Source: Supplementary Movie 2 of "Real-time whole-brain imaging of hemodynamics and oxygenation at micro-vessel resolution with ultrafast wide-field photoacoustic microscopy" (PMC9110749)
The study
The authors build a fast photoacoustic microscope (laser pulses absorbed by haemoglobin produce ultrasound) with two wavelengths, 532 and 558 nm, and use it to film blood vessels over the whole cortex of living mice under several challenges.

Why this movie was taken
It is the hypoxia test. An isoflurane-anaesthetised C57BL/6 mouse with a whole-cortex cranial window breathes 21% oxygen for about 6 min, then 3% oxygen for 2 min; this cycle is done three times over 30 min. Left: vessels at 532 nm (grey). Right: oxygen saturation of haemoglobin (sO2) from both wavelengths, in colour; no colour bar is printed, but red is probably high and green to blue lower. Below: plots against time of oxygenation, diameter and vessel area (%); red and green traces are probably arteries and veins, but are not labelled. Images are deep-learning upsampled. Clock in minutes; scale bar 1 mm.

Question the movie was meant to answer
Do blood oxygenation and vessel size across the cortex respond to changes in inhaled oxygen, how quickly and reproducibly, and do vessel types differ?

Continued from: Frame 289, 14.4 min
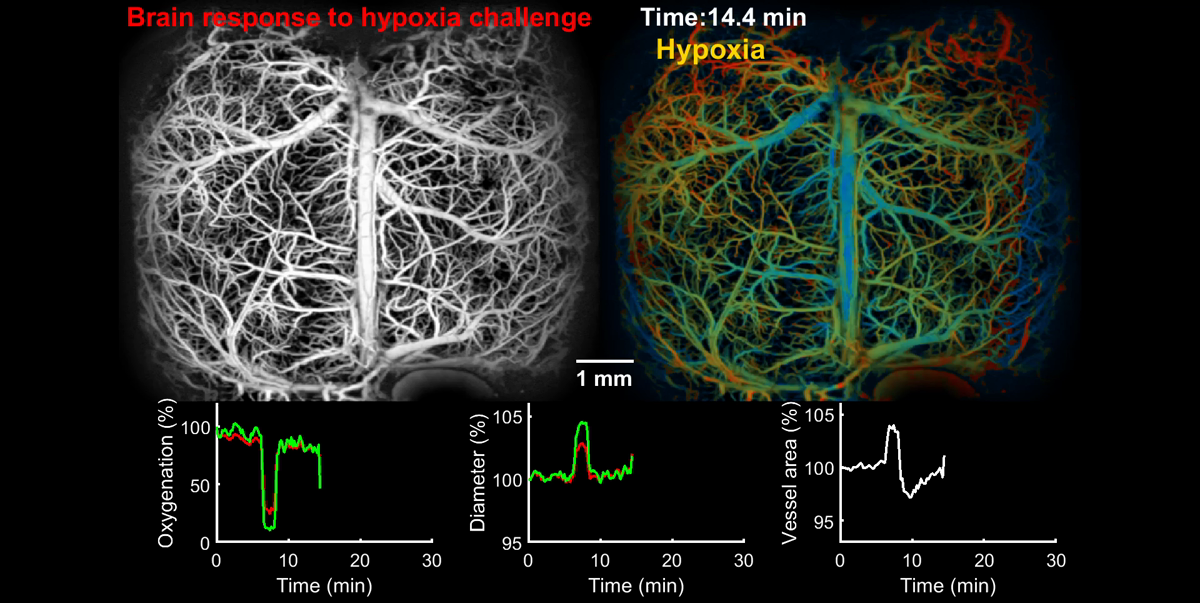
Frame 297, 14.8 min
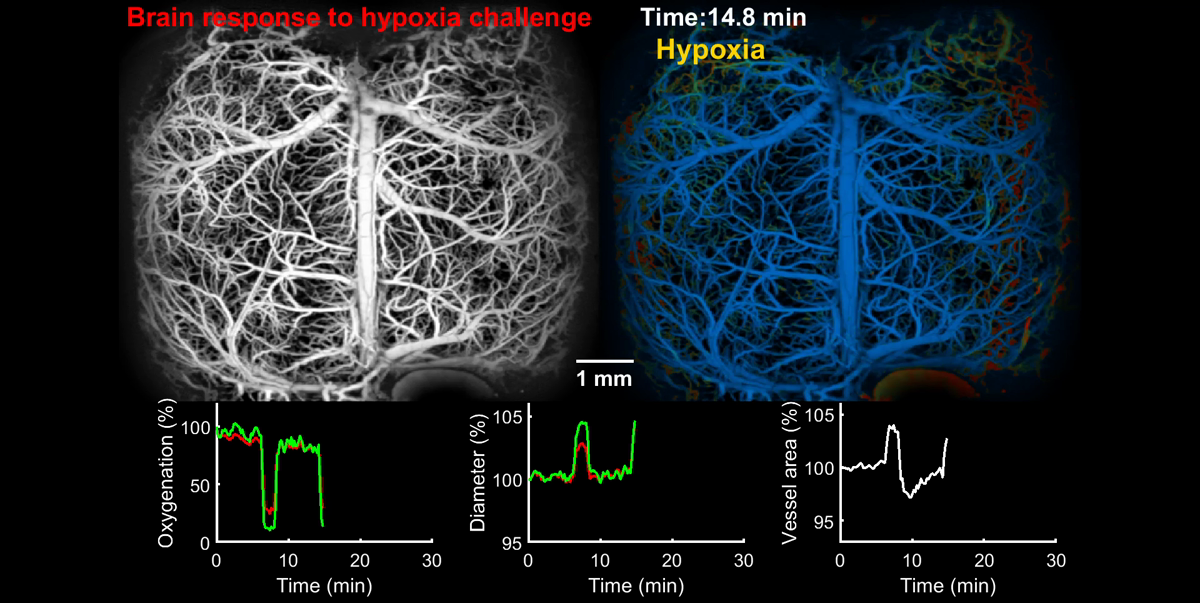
The second challenge drives the cortex almost to the low-oxygen state of the first. Within about 25 s the probably venous trace falls from 47 to about 14%, fast at first and then slowing, while the probably arterial trace becomes visible near 30%, so the ranking of vessel types repeats. The sinus and its trunks bottom out within about ten seconds, and slender branches lose their remaining oxygen over the next ten or so. Tissue extraction probably keeps veins ahead as arterial loading falls. The final uniformity of the map may partly be its colour-scale floor, since the traces still differ.

The vessels keep widening as desaturation slows: diameter climbs from nearly 102 to about 104.6%, already matching the first peak, and area reaches about 102.7% from its lower starting point. Continuing vasodilator action on smooth muscle would fit. The arterial diameter trace is hidden, so unequal dilation cannot yet be confirmed. The lateral margin is again mostly depleted, with a few highly saturated segments scattered among depleted neighbours, which supports the edge-error reading.

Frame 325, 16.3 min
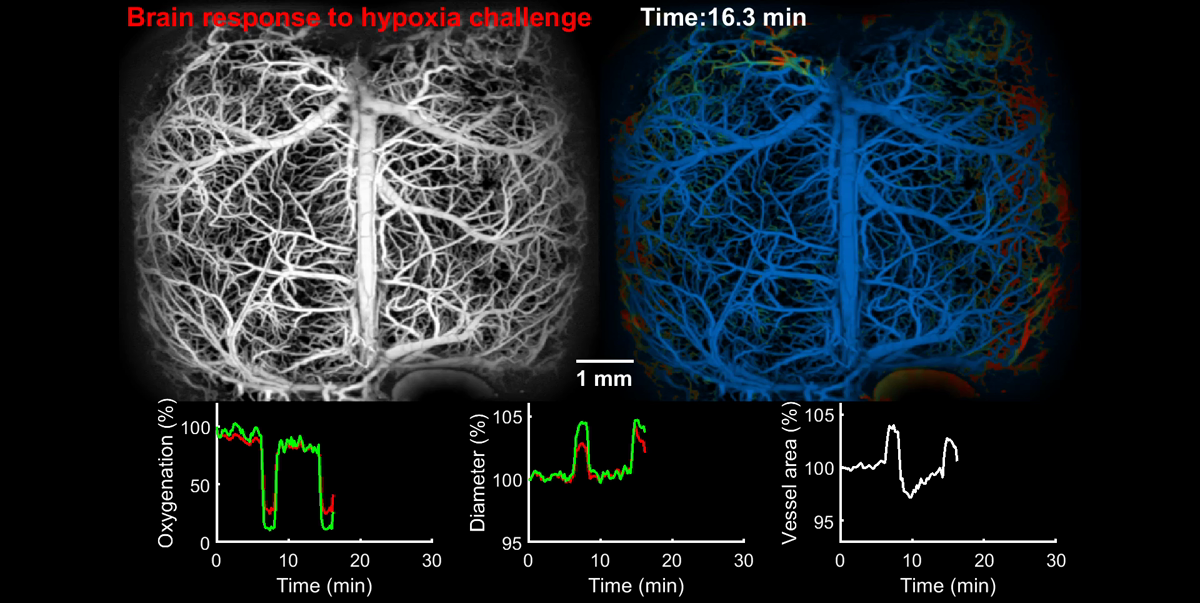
The cortex holds its second low-oxygen plateau for over a minute and only now begins to reoxygenate. The probable venous trace bottoms near 11% and the probable arterial one near 25%, repeating the first cycle. Both stay low just after the hypoxia label disappears, then rise to about 25% and 40%, arteries again ahead. A few slender branches near one end of the sinus regain saturation first, while the sinus and its tributaries remain depleted. Reloaded blood has probably reached only some arteries, though scan timing or the map's colour floor could hide wider recovery.

Vessel calibre peaks early and declines before oxygen returns. The probable arteries reach about 104%, more than in the first challenge, then narrow to 102%; the probable veins slip later, from 104.7 to 103.8%, and area from 102.8 to 100.6%. Fading hypoxic drive therefore cannot explain the whole decline: falling blood pressure or hyperventilation lowering CO2 are likelier triggers, both unmeasured.

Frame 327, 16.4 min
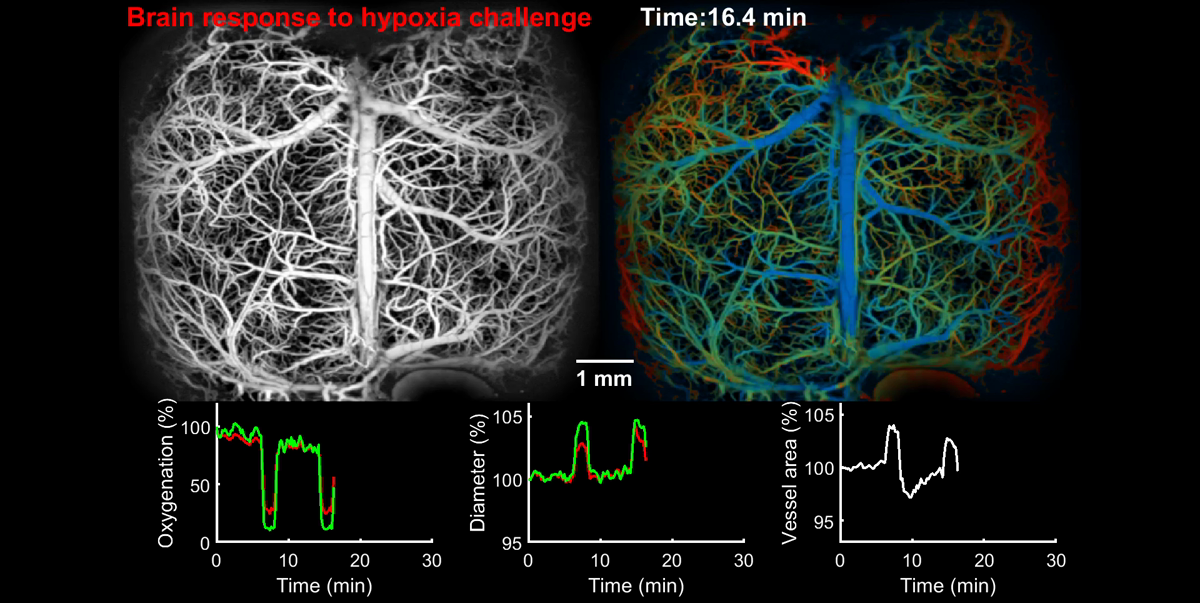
Reloaded blood now sweeps through both hemispheres and fills the cortical circulation from the arterial side. Within about six seconds, fine branches in one lateral and frontal or rear territory and a few slender vessels elsewhere regain oxygen, then most small vessels follow. The middle of the sinus and several large tributaries stay deeply desaturated. This repeats the first recovery's order and supports real blood arrival over the scan-timing explanation I raised last time.

The probable arterial trace climbs from about 40 to 56%, but the probable venous one gains more, from 25 to 48%, narrowing the gap. Since the sinus still looks depleted, that venous average probably includes many smaller veins that refill early, or the map's floor hides the sinus's first gains.

Calibre keeps falling, to about 101.4% in the probable arteries and 102.6% in the probable veins, while area slips just below baseline. Returning oxygen should now remove the dilator drive, adding to whatever started the earlier narrowing.

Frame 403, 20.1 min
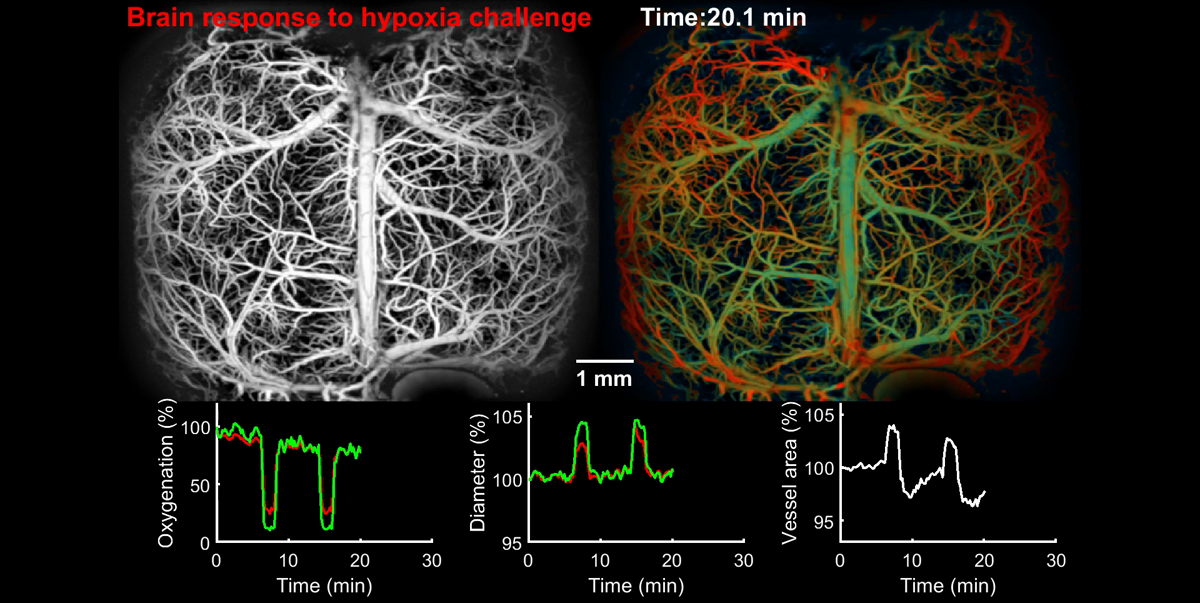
The cortex restores its oxygen supply a second time and its vessels lose their dilation, again without a full return to the first baseline. By 17.0 min reloaded blood has crossed the capillaries, bringing the sinus and its tributaries out of deep desaturation and restoring the arteriovenous gap. The visible oxygenation trace then wavers between roughly 73 and 84%, slightly below the first recovery. By the end, veins and many slender, probably arterial branches dip together, so poorer lung loading under prolonged anaesthesia is plausible, though sO2 drift remains possible.

Diameter returns close to baseline by about 17.6 min, yet vessel area keeps falling, reaching about 96.4% near 19 min before climbing to almost 98%. This repeated undershoot, about 3 points below each pre-challenge level, points to an after-effect of hypoxia rather than chance drift. Fine vessels probably carry fewer red cells while pressure or CO2 normalises, but reduced detectability could still produce it.

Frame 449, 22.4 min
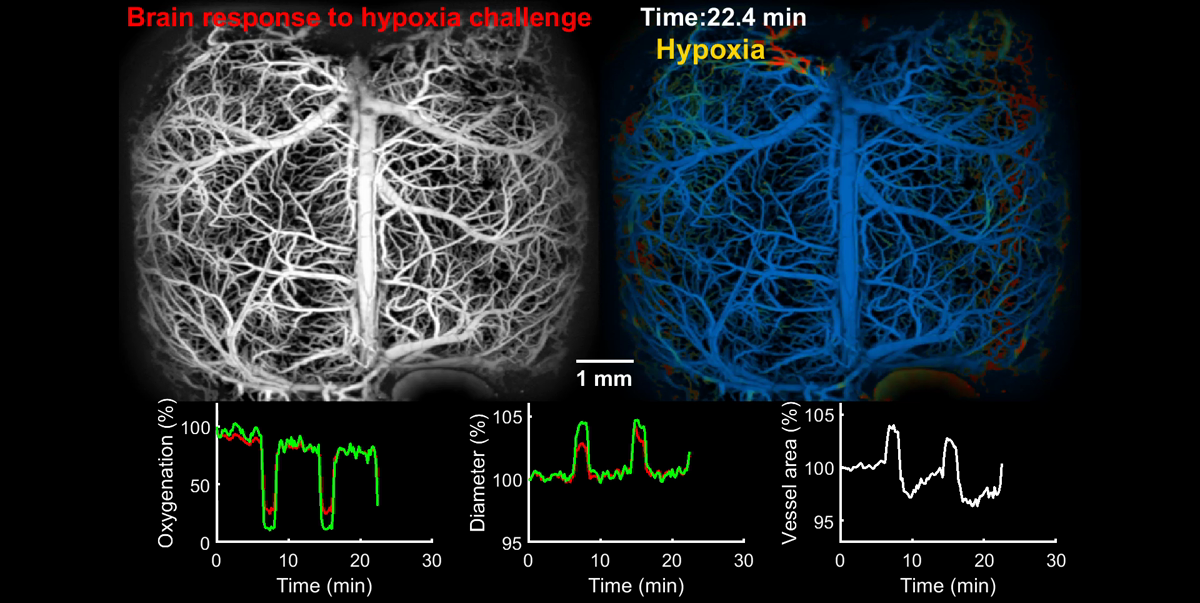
The third challenge empties the cortical circulation of oxygen faster after the switch than the first two. Until the hypoxia label appears, near 22.1 min, the oxygenation trace only wavers between roughly 72 and 83%. As the label comes on, veins, the sinus and slender branches briefly gain saturation together, the same upswing that preceded both earlier falls, and within about six seconds they turn down, against about 18 s before. Quicker gas delivery or faster breathing could shorten the delay; so could a label less exactly timed to the valve. By 24 s after the label the probable venous trace has plunged to about 32% and is still falling. The sinus, trunks and nearly all slender branches already look uniformly depleted at that value, which supports my suspicion that the map reaches its colour floor before saturation bottoms out.

The vessels widen alongside: diameter rises to about 102%, probably through early smooth-muscle relaxation with passive distension. Area had stalled near 97.5%, so this challenge began from a less recovered bed than the second. It then jumps about 3 points, to just above 100%. Such a fast rebound suggests that the fine vessels were narrowed or poorly filled and could be recruited again, although changing detectability could still contribute.

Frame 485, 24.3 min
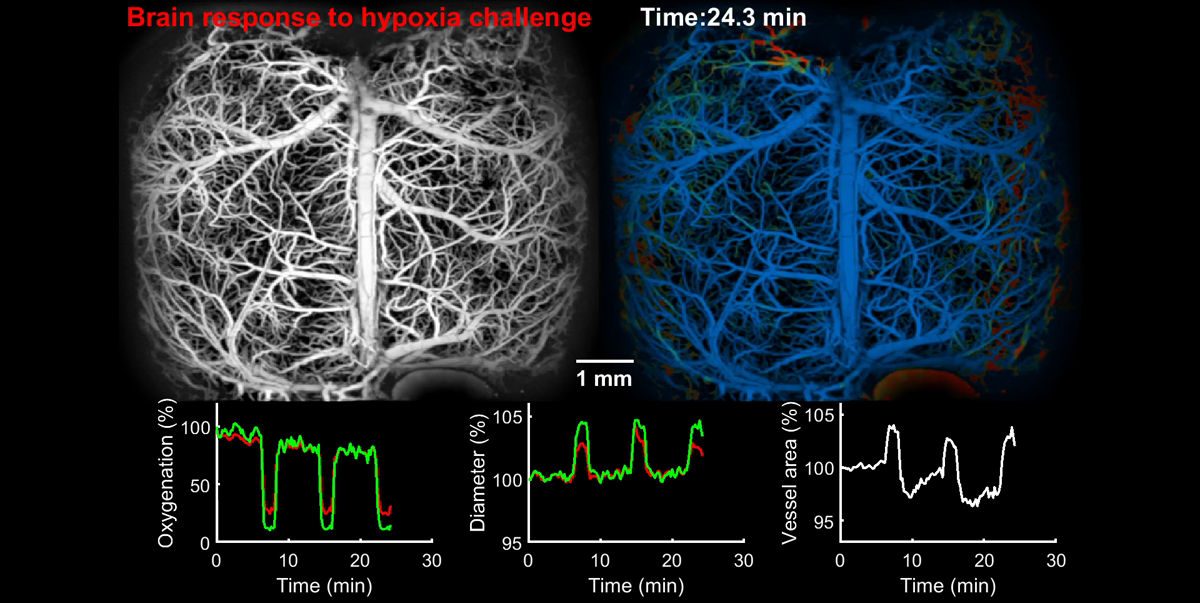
The cortex completes a third low-oxygen plateau and is only starting to reoxygenate. The probable venous trace falls from 32 to about 11% and the probable arterial one settles near 25%, so the depth of desaturation repeats well. About 15 s after the hypoxia label disappears, arteries lead again: their trace reaches about 30% and fine, mostly lateral branches regain some oxygen, while the veins gain barely 2 points and the sinus stays depleted.

The vessel types diverge in calibre. The probable arteries peak early near 102.7% and hold within about 0.3 points of that until the label goes off, then slip to about 102%, whereas the probable veins stay near 104.2–104.6% and area climbs to about 103.7%. The clear arterial narrowing before reoxygenation in the second challenge therefore does not repeat; this slip is no larger than baseline wavering. Inflow alone explains the wide veins poorly; venous relaxation or raised venous pressure from a hypoxic heart might contribute. Veins and area drop by 1–1.5 points after the label goes off, while venous oxygen is still near its floor, so pressure or CO2 may change before tissue oxygen does; time-averaging of the plots could also advance the fall.

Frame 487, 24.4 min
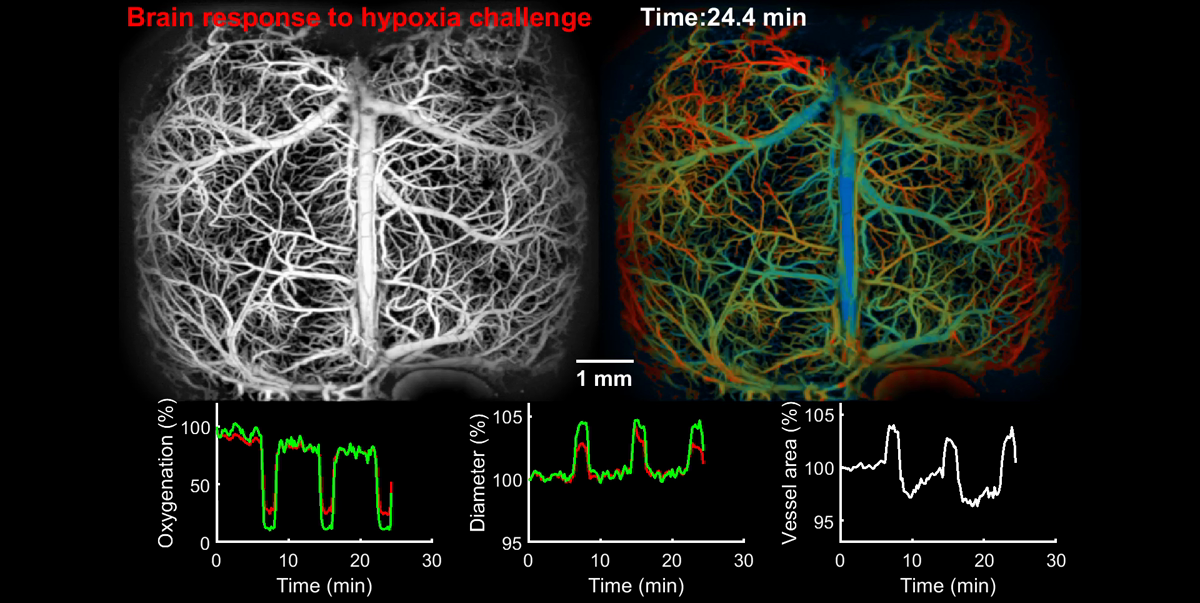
Reloaded blood sweeps through the cortex for the third time, again filling it from the arterial side. Within about six seconds, slender branches across both hemispheres regain oxygen first, including one running beside the still-depleted sinus, and their tributary veins follow as that blood crosses the capillaries. The probable arterial trace climbs from about 30 to 52% and the probable venous one from about 13 to 42%, so the gap narrows as before. Such a fast venous gain suggests brisk capillary transit, though flow is not measured.

Large veins do not refill together. Some broad tributaries and both ends of the sinus recover while its middle stays deeply desaturated, probably because it still holds late-arriving blood from slower territories. Its abrupt boundary could instead reflect the map's colour floor or scan timing.

The vessels narrow further, to about 101.3% in probable arteries and 102.3% in probable veins, while area falls to about 100.5%. Smooth muscle probably regains tone as returning oxygen removes the dilator drive.

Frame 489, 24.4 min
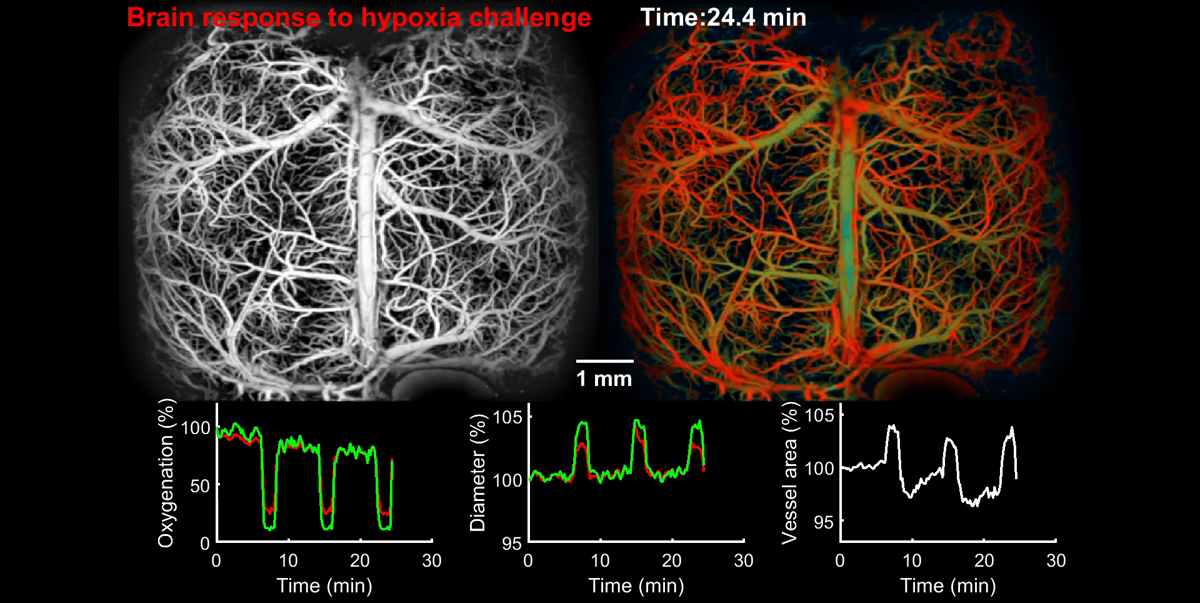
The cortex completes most of its third reoxygenation within about six seconds as reloaded blood crosses the capillaries and washes out the remaining depleted venous blood. Both oxygenation traces climb to about 70–72%, the probable veins gaining nearly 30 points and the probable arteries about 20, so the averages nearly meet. An arteriovenous gap survives on the map, but it is small: most slender branches are highly saturated, and the large tributaries, though lower, are already better saturated than just before this challenge. After the first two challenges veins only returned to about their earlier level at this stage, so extra flow during the still-fading dilation is a possible cause.

The sinus refills unevenly. Its deeply desaturated middle shrinks from both ends and fades to an intermediate level. A single front carried along one flow direction explains that poorly; tributaries probably deliver reloaded blood at different places and times. At one end, the sinus turns highly saturated with one large tributary while its opposite partner lags. The retreating boundary weakens my fixed scan-timing explanation, though the colour floor may have sharpened it.

Diameters fall to about 100.6% in the probable arteries and 101% in the probable veins, and area to 99%. Dilation is nearly gone, as expected if smooth muscle is regaining tone.

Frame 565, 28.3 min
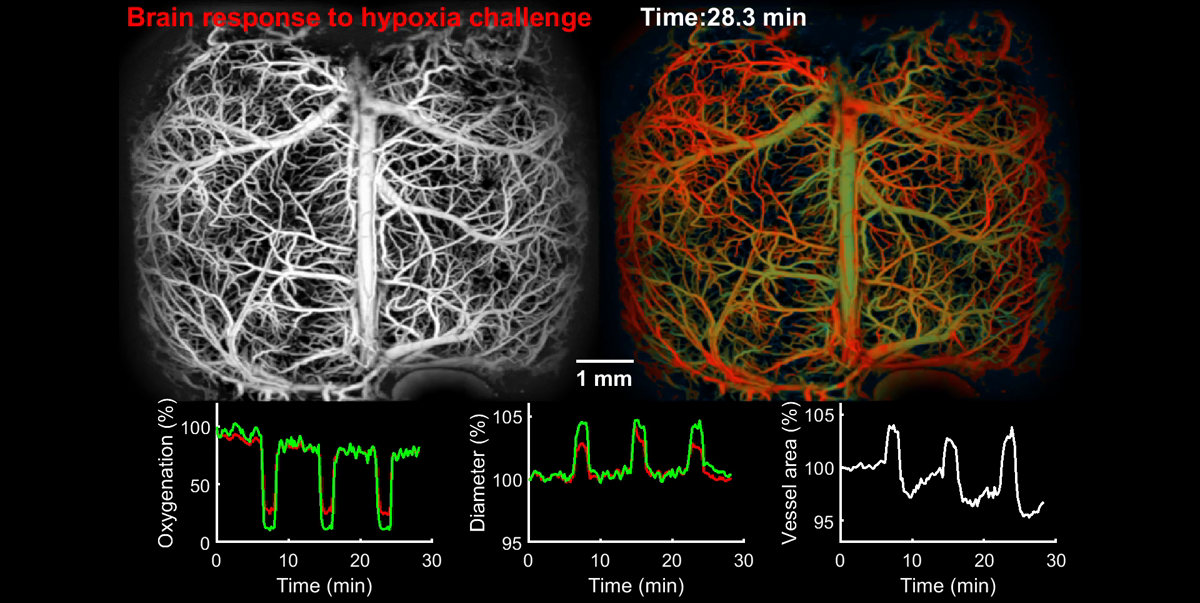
The cortex finishes recovering its oxygen supply, but its small-vessel bed is left less filled than after either earlier challenge. By about 24.5 min the middle of the sinus has lost its deep desaturation. The sinus and its tributaries then stay, on average, better saturated than in any earlier normoxic period, while the slender, probably arterial branches remain below their first baseline, so the arteriovenous gap on the map is narrower. Greater flow or lower oxygen consumption would do this; sO2 drift is possible. The oxygenation trace does not show it: it wavers between roughly 70 and 82%, short-term swings in the veins following it, but its level stays low.

Calibre settles more slowly. The probable arteries return to baseline by about 26–27 min, while the probable veins hold near 101% and end about 0.5 points wider. Passive venous recoil could lag arterial tone, but the gap is small. Vessel area bottoms near 95.3% before climbing to about 96.6%. Its three troughs deepen, largely because each challenge begins before the last undershoot has recovered; fewer red cells in fine vessels or weaker detection would fit.

The sinus ends stay highly saturated in this steady state, so I relied too much on arrival timing to explain them; different drainage or local sO2 bias is possible.

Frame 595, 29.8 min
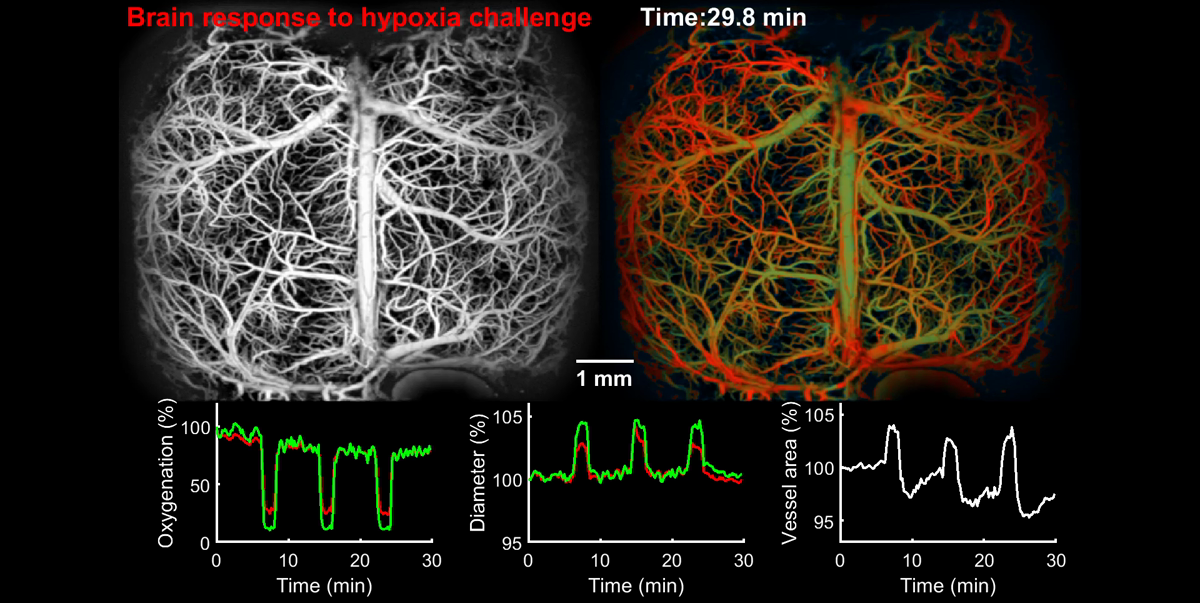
The cortex stays in its recovered state on 21% oxygen, and mainly its small-vessel bed is still changing. The oxygenation trace wavers between about 75 and 82%, and the sinus with its tributaries dips slightly near 29.0 min and recovers, staying better saturated than in the first baseline. Vessel area climbs slowly from 96.6 to about 97.4%, probably as fine vessels regain red cells. Mean diameters end near 99.8% in probable arteries and 100.4% in probable veins, so the incomplete recovery of the vessels lies mostly in area, though weaker detection remains possible.

Over three cycles, the cortex lost and regained most of its blood oxygen within tens of seconds to similar depths, while the vessels widened by only 3–5%, too little to prevent desaturation. Veins probably desaturated and widened more than arteries.

I read the converging oxygenation traces as a narrowing arteriovenous gap; if each is normalised to its own baseline, they would overlap in normoxia anyway. The map, which does keep the gap, shows it narrower at the end because veins sit higher and slender branches slightly lower.

